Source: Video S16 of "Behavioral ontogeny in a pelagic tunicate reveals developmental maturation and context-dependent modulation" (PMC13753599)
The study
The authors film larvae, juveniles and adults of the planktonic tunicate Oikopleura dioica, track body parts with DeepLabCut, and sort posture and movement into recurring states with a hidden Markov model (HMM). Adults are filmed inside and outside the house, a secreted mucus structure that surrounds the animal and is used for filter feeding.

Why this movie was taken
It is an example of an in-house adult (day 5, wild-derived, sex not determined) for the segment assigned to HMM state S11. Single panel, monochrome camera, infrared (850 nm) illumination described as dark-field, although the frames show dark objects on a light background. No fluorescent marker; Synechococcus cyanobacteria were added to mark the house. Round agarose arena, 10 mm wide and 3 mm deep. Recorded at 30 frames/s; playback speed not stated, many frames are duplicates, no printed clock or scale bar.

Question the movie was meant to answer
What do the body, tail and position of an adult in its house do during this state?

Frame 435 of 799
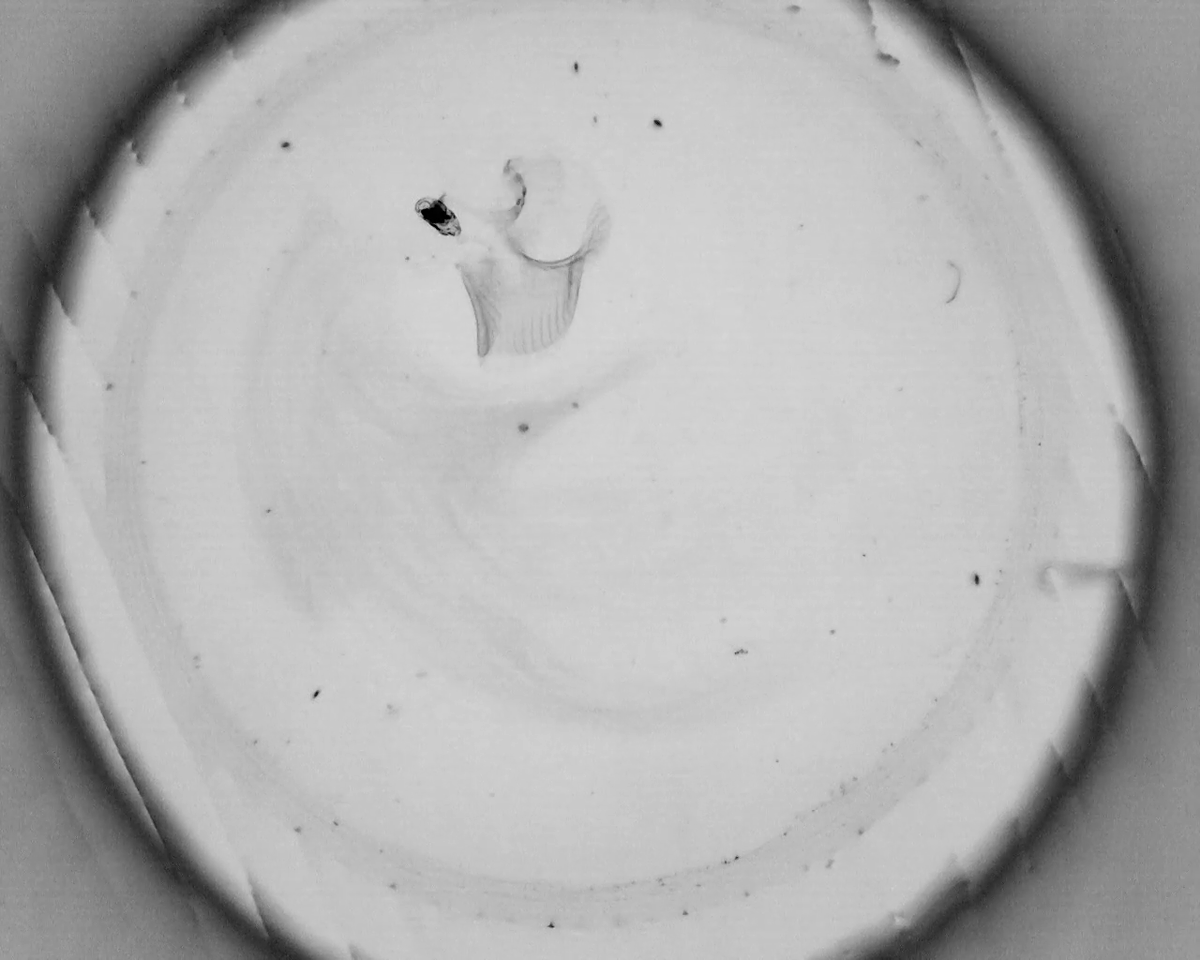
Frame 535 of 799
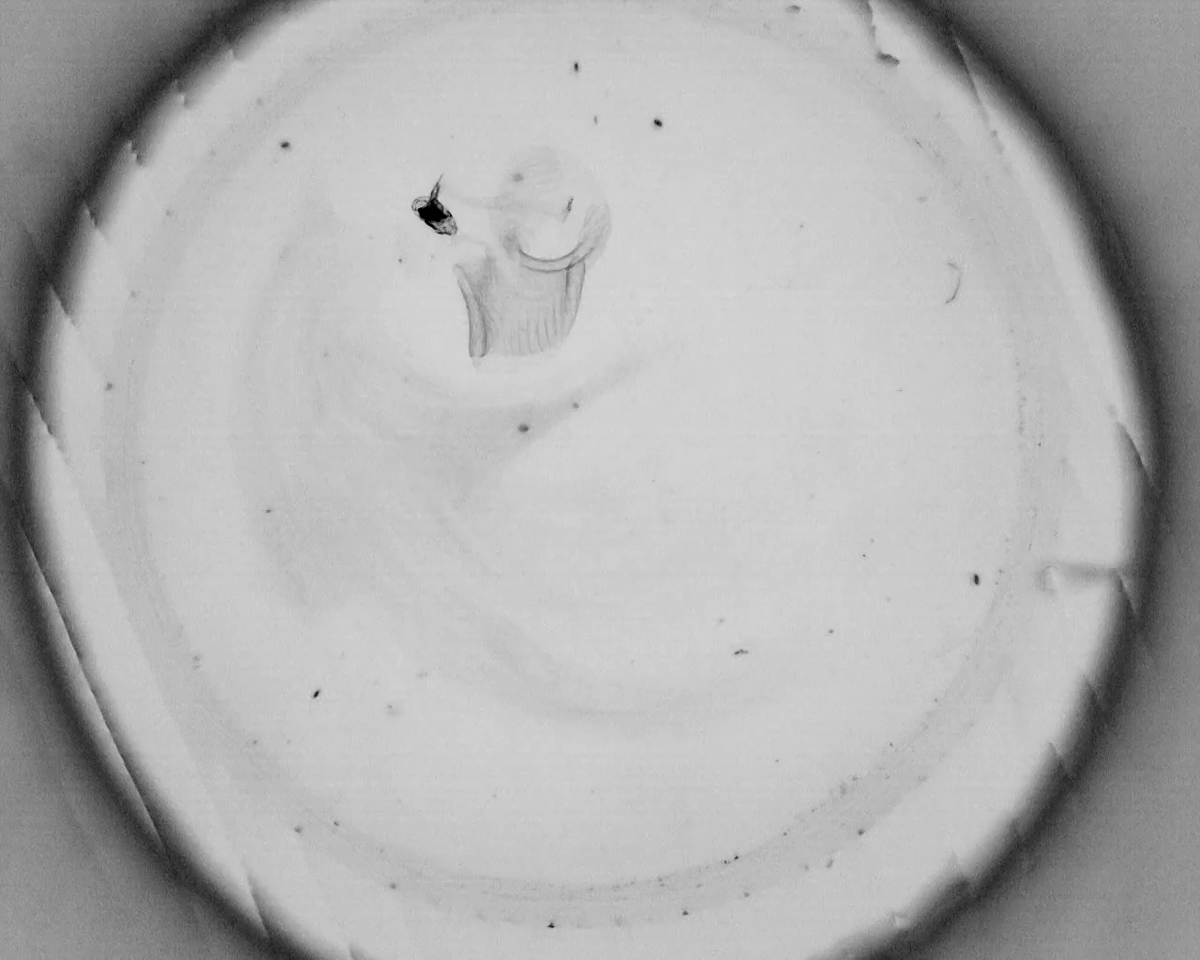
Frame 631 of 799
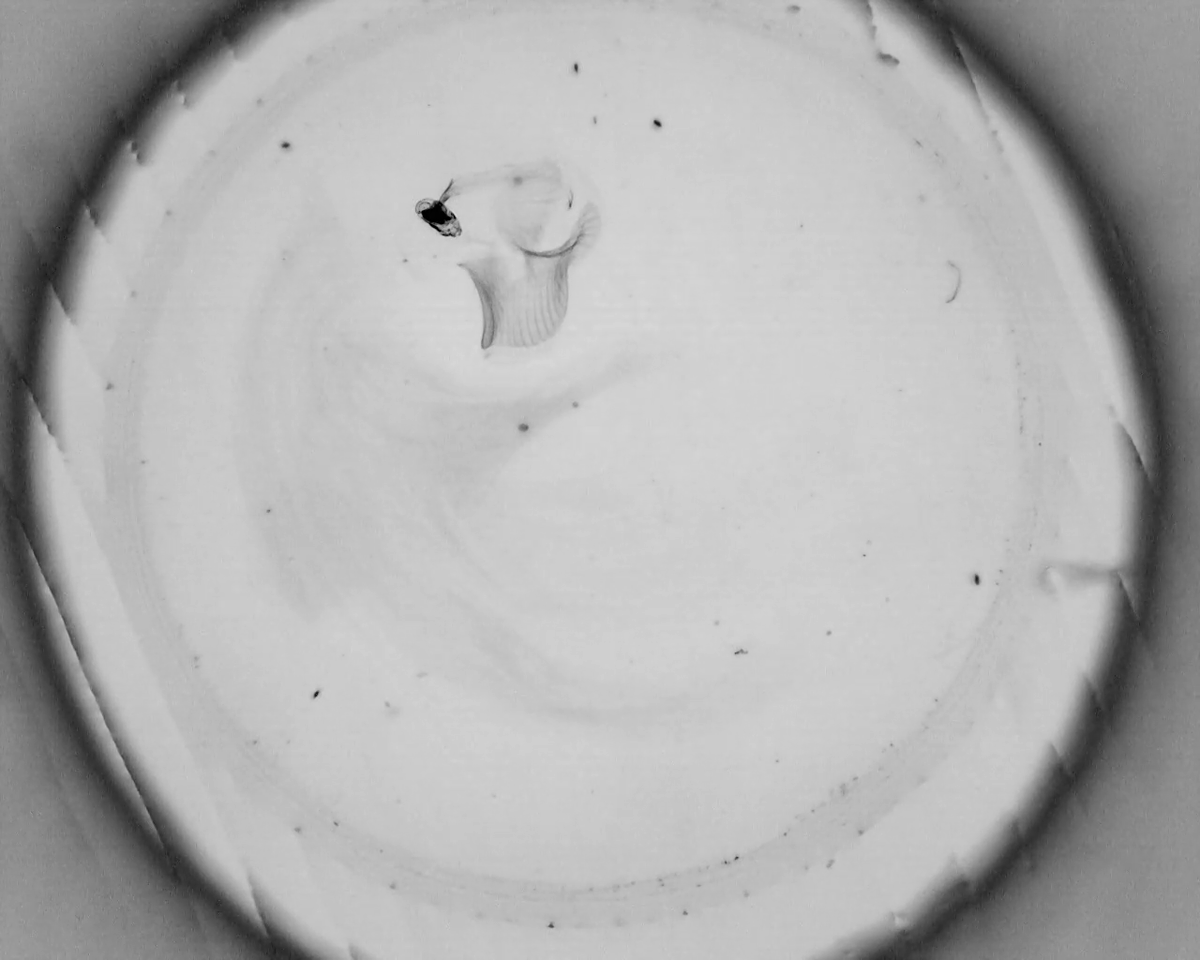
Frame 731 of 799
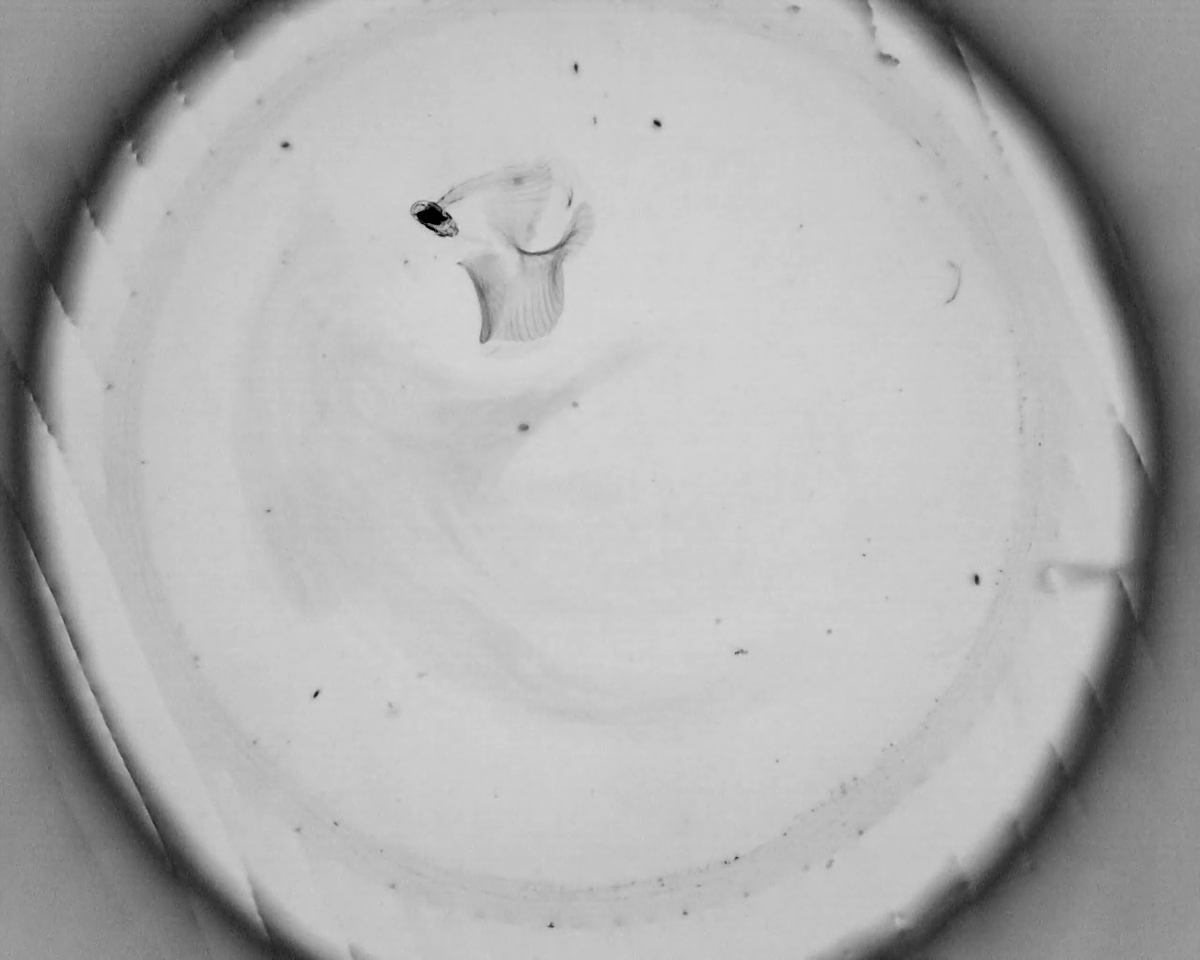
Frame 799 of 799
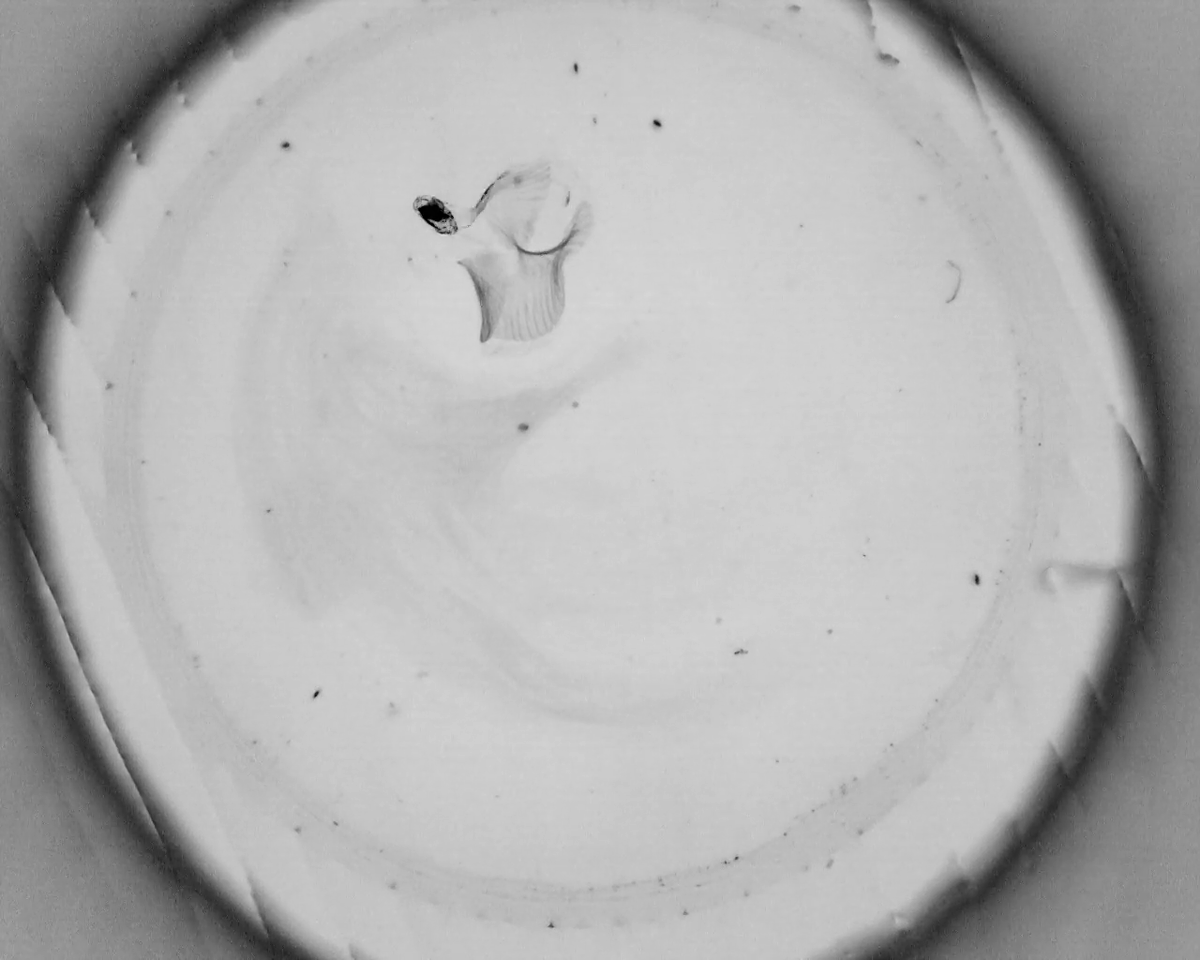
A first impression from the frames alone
House deflates in two phases after pumping stops, then stays open at a plateau. Seen: after the last full bend near 601, the filter narrows by more than a tenth within about ten frames, by nearly a fifth by 631, then by only about 7% more by 731, with almost no change after that. The ribs stand out and the walls become more concave, but the filter never collapses. Established: in this species house walls are held open by tail pumping and depressurise during arrests. Inference: a fast elastic recoil, then slow drainage, then a resting shape set by the mucous walls. This would leave the filter quickly usable after a pause and would give a mechanical time constant for the house. Tilting could add to the apparent narrowing.

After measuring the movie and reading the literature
Feeding house sags to a plateau during pauses
In one long pause filmed from one side, a small tunicate's mucus feeding house narrowed by about a fifth after the tail stopped, then kept a nearly constant, still-open shape until just before the film ended.

Two things speak first against the finding as written: its two phases are not established, and there is just one long pause, filmed from one side, so tilt and repeatability of the curve cannot be tested.

Oikopleura feeds inside a mucus house that its beating tail keeps inflated. Near the end of this movie the tail stops for about 190 file frames and the food-concentrating filter sags: its sides become concave, ribs stand out, and paired outlines merge.

The sag is real. Along rows that follow the filter's upward drift, and relative to inflated frame 587, width was 0.92 at frame 601, 0.80 at 611, 0.75 at 631 and 0.73 at 731 and 793. The reader's early figures and plateau hold. The later 7% does not: 2-3% is lost after 631, the rest being filter drift through a fixed line.

From 603 to 661 one exponential with a constant near ten frames fits to 0.2%. BIC favours a second term, but its size is not constrained, and over the longer stretch residuals are strongly correlated. The start is awkward too: the filter had just dipped and only partly refilled, and the tail was still settling until about 609.

Ribs converge by 0-8% depending on method, barely above measurement error, while width falls by about 20% from 601. Rigid tilt or uniform shrinkage would change both equally, so margins probably draw in or fold. The trunk drifts as well, so some tilt remains possible.

Narrowing accompanied a tail stop in 3 of 3 short arrests in two other animals: two measured in mmc23, falling by roughly a fifth with overshoot on restart, and one seen in mmc22. All three recovered. Recovery from the long arrest is not filmed. Against a simple story, the filter also dips 13 times during pumping at similar rates; in the one I stepped through, the tail kept moving. What causes those dips is untested.

The source text that I searched does not report sagging in pauses; I saw supplement pages 1 and 10 and read legends for others, but not every figure. The mechanism is published: Hiebert et al. 2023 (PMC10688231) describe pressure loss when the tail leaves its pads and relaxation of elastic filters, citing Conley et al. 2018, which I could not read. Pressure, elasticity and feeding benefit were not measured here.

Verdict: a genuine and mostly known process. What may be new is one time course and plateau. A second view and many long arrests are needed.

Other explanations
1) Rigid tilt. For: paired outlines merge, the filter moves up, the trunk drifts. Against: a rigid turn about the long axis would scale ribs and total width alike (0.92 v 0.80), and walls turn concave. About 0.1 as the main cause; as a contributor about 0.35. The deciding test, a second view, cannot be run. 2) Two true mechanical phases. For: BIC. Against: unconstrained second term, correlated residuals, fast part overlaps the tail's last movement. About 0.15. Deciding test (many long arrests) cannot be run: only one exists in the movies opened. 3) The fast part is set by the tail's last movement or release from its pads. For: timing to about 609. Against: width relaxes smoothly afterwards. About 0.25 as a contributor; not separable here. 4) Drift of the filter through fixed measuring rows. Explains the reader's extra narrowing after 631, not the main fall; under 0.03 for the main fall.

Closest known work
PMC10688231 (Hiebert et al. 2023, opened by passages). Same: O. dioica in its house, tail arrest, loss of the pad seal, depressurisation with backflow, relaxation and shortening of elastic filter fibres, rapid reinflation. Differs: 1-day animals, brief arrest (flow reversal shown within 0.30 s), flow fields; no filter-width time course or long plateau in the passages read. Left as possibly new: one width time course and plateau. Its reference 20 (Conley et al. 2018, Limnol Oceanogr, self-cleaning filter), credited there with the relaxation mechanism, was not found in the searches and not read; it could already contain this. PMC5965991: tried, not in the open collection. Other search hits were judged by title and opening only.

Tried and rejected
Fixed-row widths after 631 (filter drifts through the rows, edges jump). Corner-based filter length (corner detector jumped at 681-701) and individual rib tracking (tracks merged). Fixed-row rib spacing, which suggested no change, because the filter moves; this would have strengthened the case against uniform shrinkage. A stretched exponential and a hyperbola fit the fixed-row data nearly as well as two exponentials (BIC -863 and -856 v -869), so curve shape alone does not identify two processes. Effective-sample BIC values in a check were not used: their sample sizes differ between models. Seconds are not given because the file's timing is uncertain.

